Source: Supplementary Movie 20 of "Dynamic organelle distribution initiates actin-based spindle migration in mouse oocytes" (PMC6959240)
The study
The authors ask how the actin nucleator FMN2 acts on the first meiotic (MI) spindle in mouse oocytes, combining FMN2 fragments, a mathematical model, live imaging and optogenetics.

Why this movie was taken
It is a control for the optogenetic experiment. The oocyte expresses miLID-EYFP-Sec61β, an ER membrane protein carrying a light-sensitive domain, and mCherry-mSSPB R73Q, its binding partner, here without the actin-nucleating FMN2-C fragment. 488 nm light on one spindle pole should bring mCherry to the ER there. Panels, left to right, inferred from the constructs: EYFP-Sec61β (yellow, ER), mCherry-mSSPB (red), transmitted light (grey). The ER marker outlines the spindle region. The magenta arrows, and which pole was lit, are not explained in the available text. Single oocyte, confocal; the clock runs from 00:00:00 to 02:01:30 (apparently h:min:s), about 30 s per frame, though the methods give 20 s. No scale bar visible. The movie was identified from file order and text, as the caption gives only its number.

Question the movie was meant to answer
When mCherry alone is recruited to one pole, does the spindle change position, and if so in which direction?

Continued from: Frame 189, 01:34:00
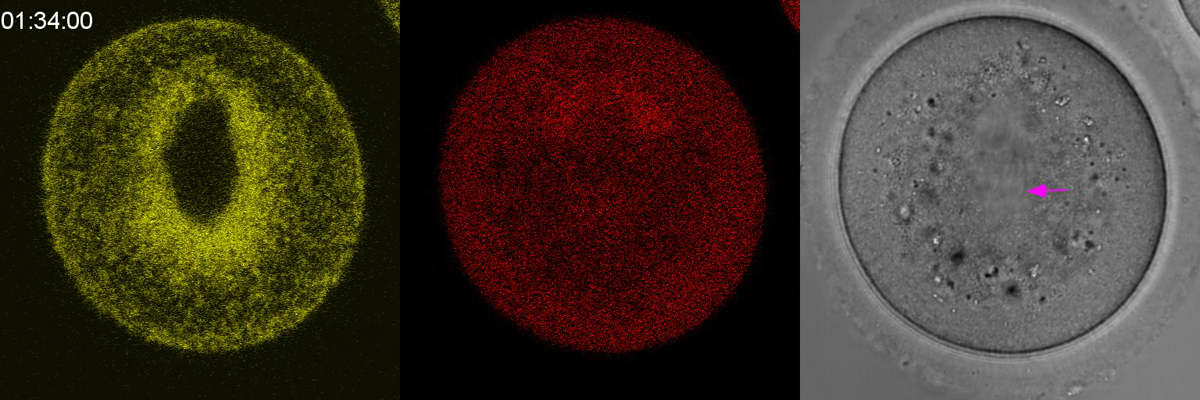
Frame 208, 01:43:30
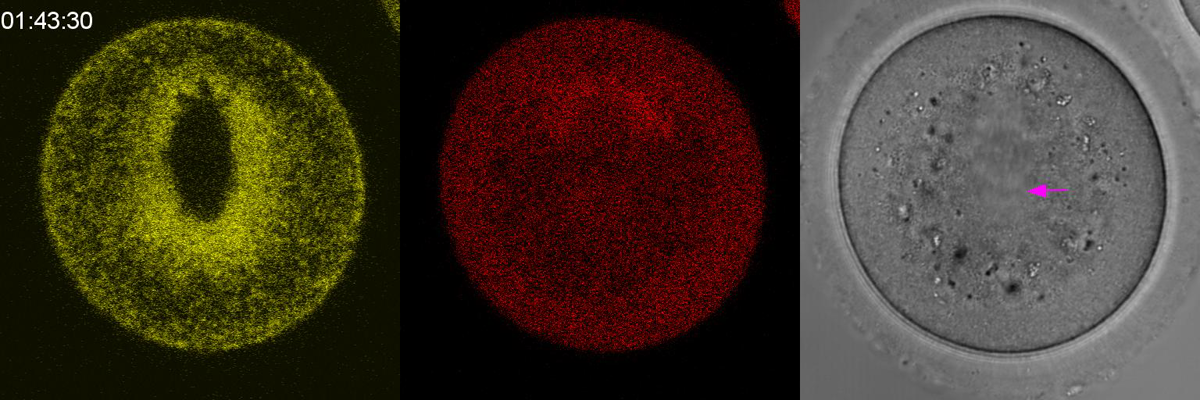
The spindle advances only slightly: its cycle-averaged position gains about 0.5% of the oocyte's diameter in nine and a half minutes, after more than 100 minutes of mCherry-mSSPB capture. The ER-poor region first swings forward to about 01:36:30 and then back to 01:41:30, in step with the whole field, which masks the creep. Granules show no shared flow.

The ER at the recruiting pole keeps changing. A cleft stands open at the tip by 01:37:00, is narrower and partly cut off by 01:39:00 to 01:40:30, leaves a nearly flat edge at 01:42:00, and returns as jagged prongs at 01:43:30. Several openings at one end fit membranes parted around separate microtubule bundles, still a guess, while the changing section probably adds to their coming and going.

The midzone point is sharp at 01:35:30, almost smoothed out by 01:42:00, then back, so an edge chromosome may be moving through the section. mCherry-mSSPB still caps only this pole, strongest on the marker-side shoulder, confirming continued capture.

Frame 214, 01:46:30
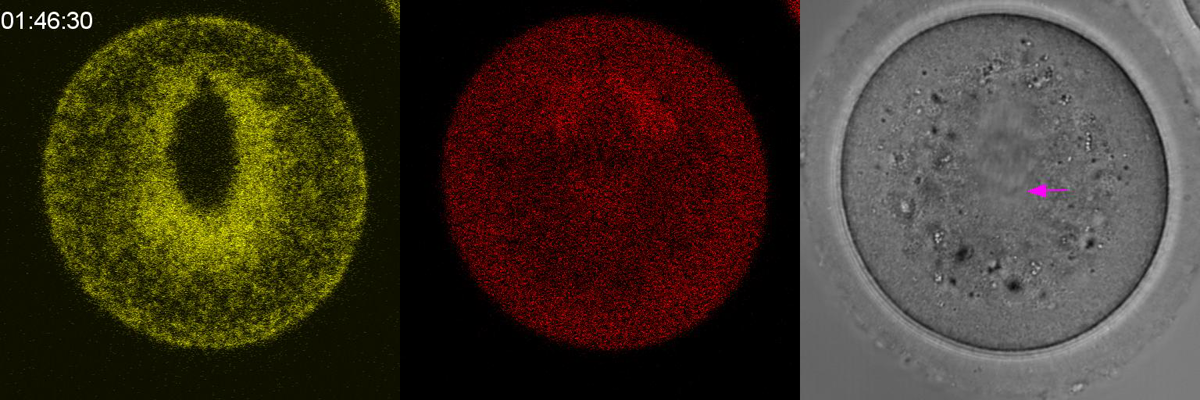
The spindle's ER-poor region moves about 2% of the oocyte's diameter toward the recruiting pole within three minutes. This matches the size and timing of the forward half of the roughly nine-minute swing seen since the first half-hour, which the zona and whole field share. A changing section through a tilted spindle is therefore the best explanation, with at most a small share of true advance. The unlit end draws back by about 1% and the recruiting tip barely advances, which also fits a tilt or ER filling in better than a push on the whole spindle, and granules show no shared flow.

At the recruiting pole, the side prong disappears after 01:44:30, leaving a single narrow cleft on the spindle's axis, perhaps kept open by polar microtubules. Similar clefts have tended to stand out during forward swings, so the section probably affects how open they look.

mCherry-mSSPB remains on both shoulders, stronger on the marker's side and no brighter than before, so the shift does not follow a change in tethering.

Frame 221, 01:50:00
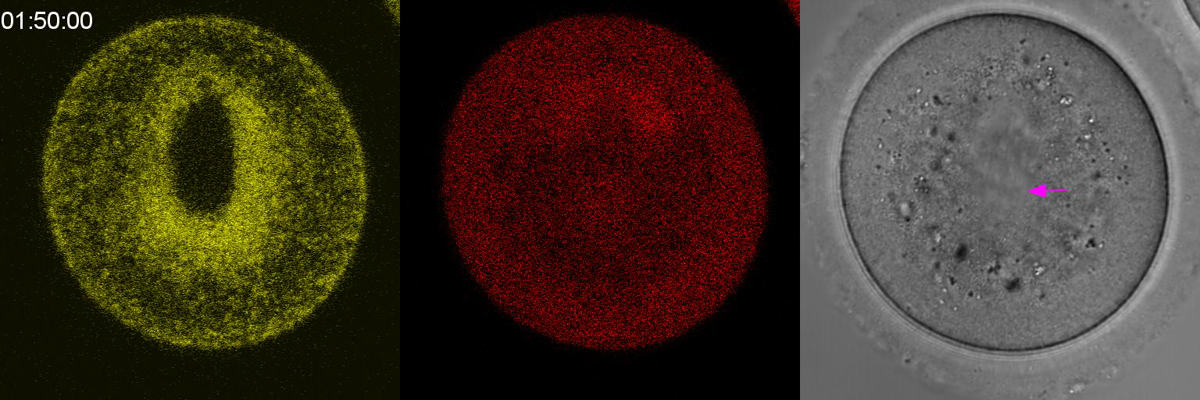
The spindle's ER-poor region swings back from the recruiting pole by about 2% of the oocyte's diameter, cancelling the shift seen at 01:46:30. This is the returning half of the cycle shared with the whole field, so neither the step nor its reversal shows the spindle being pushed. The slow creep persists beneath it: the region lies nearer the recruiting pole than at the previous return, around 01:41:30. Granules still show no shared flow.

At the recruiting pole, membrane appears across the base of the axial cleft by 01:49:30, leaving a small ER-poor pocket beyond the tip at 01:50:00. The pocket of 01:14:30 appeared at nearly the same point in the cycle, so a pocket may be one persistent cleft cut at a different depth, although membrane closure cannot be excluded. The midzone point softens and the flanks become straighter, again consistent with a changed section.

mCherry-mSSPB still favours this pole's shoulders and is clearest on the marker's side, at nearly the same level as before. The tether therefore stays engaged through both halves of the swing.

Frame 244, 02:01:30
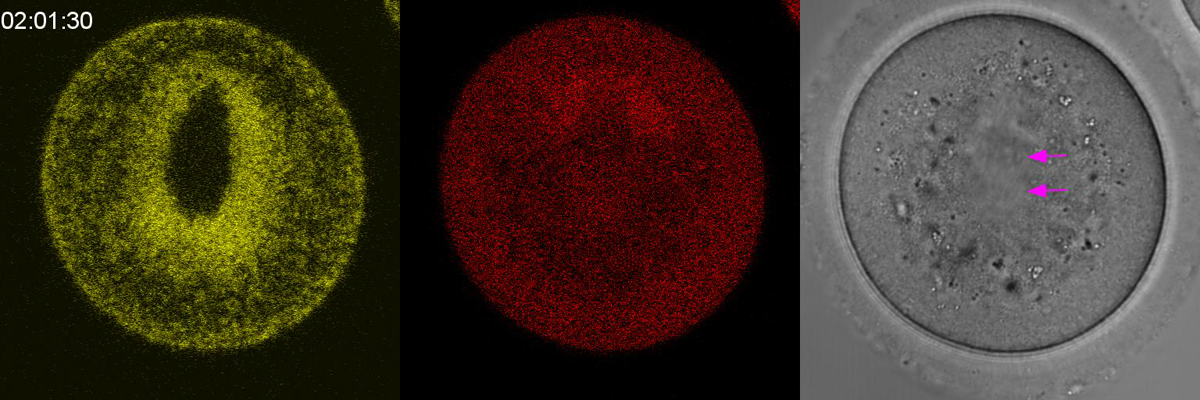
The spindle ends the movie still far from the cortex but clearly displaced toward the recruiting pole. It swings forward and back once more in this interval, with the whole field, and its cycle-averaged position hardly changes, near 9% of the oocyte's diameter beyond where it stood in the first frame. A second marker now appears level with the present midzone, about 10% of the diameter from the first, which lay at the starting midzone. The pair probably marks start and finish; roughly 2% of their separation comes from drift of the whole oocyte across the field.

Native FMN2 and actin probably drive this creep, which runs in small amounts over most of the movie. It is directed toward the lit pole, but one oocyte cannot separate any effect of light or tethering from a pre-existing bias.

Clefts and pockets keep appearing at the recruiting pole, which ends as a lopsided point, while mCherry-mSSPB caps both shoulders. Capture therefore lasts to the end without carrying the spindle to the cortex, and no anaphase or polar body is visible.

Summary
This meiosis I oocyte moved its spindle slowly off centre while mCherry-mSSPB was tethered to ER at one pole. FMN2-nucleated actin is known to power such migration, but actin was not imaged here. At 00:00:00 the spindle, read as the ER-poor region inside the EYFP-Sec61β sheath, lay at the centre and mCherry was almost even. At 00:02:30 mCherry stepped up over one pole, reached about 30% above the cytoplasm by 00:04:00, and stayed there to 02:01:30, probably marking light-driven capture.

The spindle made little net progress in the first 25 minutes, then crept steadily toward the recruiting pole. Averaged over its swings, it moved about 7% of the oocyte's diameter between the first and last ten minutes. Behind the unlit pole the ER boundary advanced about 8%, but at the recruiting pole only about 5%, so the ER-poor region also became slightly shorter and narrower. Chromosomes, visible in averaged frames as a row of gaps in the soluble mCherry, moved the same way, by roughly 5 to 9%. This makes sheath remodelling alone an unlikely cause.

Forward and backward swings of 2 to 3% repeat every 9.3 minutes throughout, including the steps at 01:46:30 and 01:50:00. The zona and whole field share this period, so the swings probably come from the imaging setup. The spindle never reached the cortex, and no anaphase or polar body was visible.

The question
Yes: the spindle changed position, moving slowly toward the pole that recruited mCherry. The comparison of 00:00:00 with 02:01:30 shows it, and the paired arrows probably mark start and finish, although about a fifth of their spacing is drift of the whole oocyte. If the oocyte is 75 to 80 µm wide, as is typical, the spindle moved 5 to 6 µm, or about 0.05 µm/min. Control spindles in another study relocated at 0.20 ± 0.06 µm/min [PMC3128265].

Three companion movies with the same layout (19, 21 and 22) show the opposite relation: the spindle moves away from the pole that recruits mCherry, by roughly 3 to 7%. In Movie 22 it turns back after recruitment is switched to the other pole. Their constructs are not stated in the available text, so which carry FMN2-C is a guess. Here, at least, mCherry alone did not push the spindle away from the lit pole.

The movie answers displacement and direction for this oocyte, but only partly serves as a control. The lit pole is inferred from mCherry, the baseline before capture lasts two minutes, and one cell cannot separate native migration from effects of light or tethering.

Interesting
The ER sheath becomes more polarised. Ahead of the spindle it thins from about 11 to 8% of the oocyte's diameter, and behind it thickens from about 14 to 20%. The supplement reports a slight increase in ER at the back edge of migrating spindles. If FMN2 sits on this ER, the trailing membrane could concentrate pushing actin, or could simply pile up passively. I am fairly sure of the asymmetry; bleaching may exaggerate the thin side but cannot thicken the other. An unlit oocyte with labelled actin, compared with FMN2 loss, would test it.

The 9.3-minute swing looks like pulsed force but is probably not biological. The zona moves with it, cortical ER texture changes and returns with it, and two companion movies show field cycles of 8 to 8.5 minutes. A heating or focus cycle passing the section through a tilted spindle is my guess. Volumetric imaging, or fixed beads in the same dish, would settle it.

Clefts and pockets recur in the ER at the leading pole, as at 01:14:30. They tend to look more open during forward swings, so some of their coming and going reflects the section, though their growing prominence after the first half-hour does not follow the cycle. Polar microtubules may part the membranes, or illumination may disturb them. Labelling microtubules and lighting the opposite pole would test both.

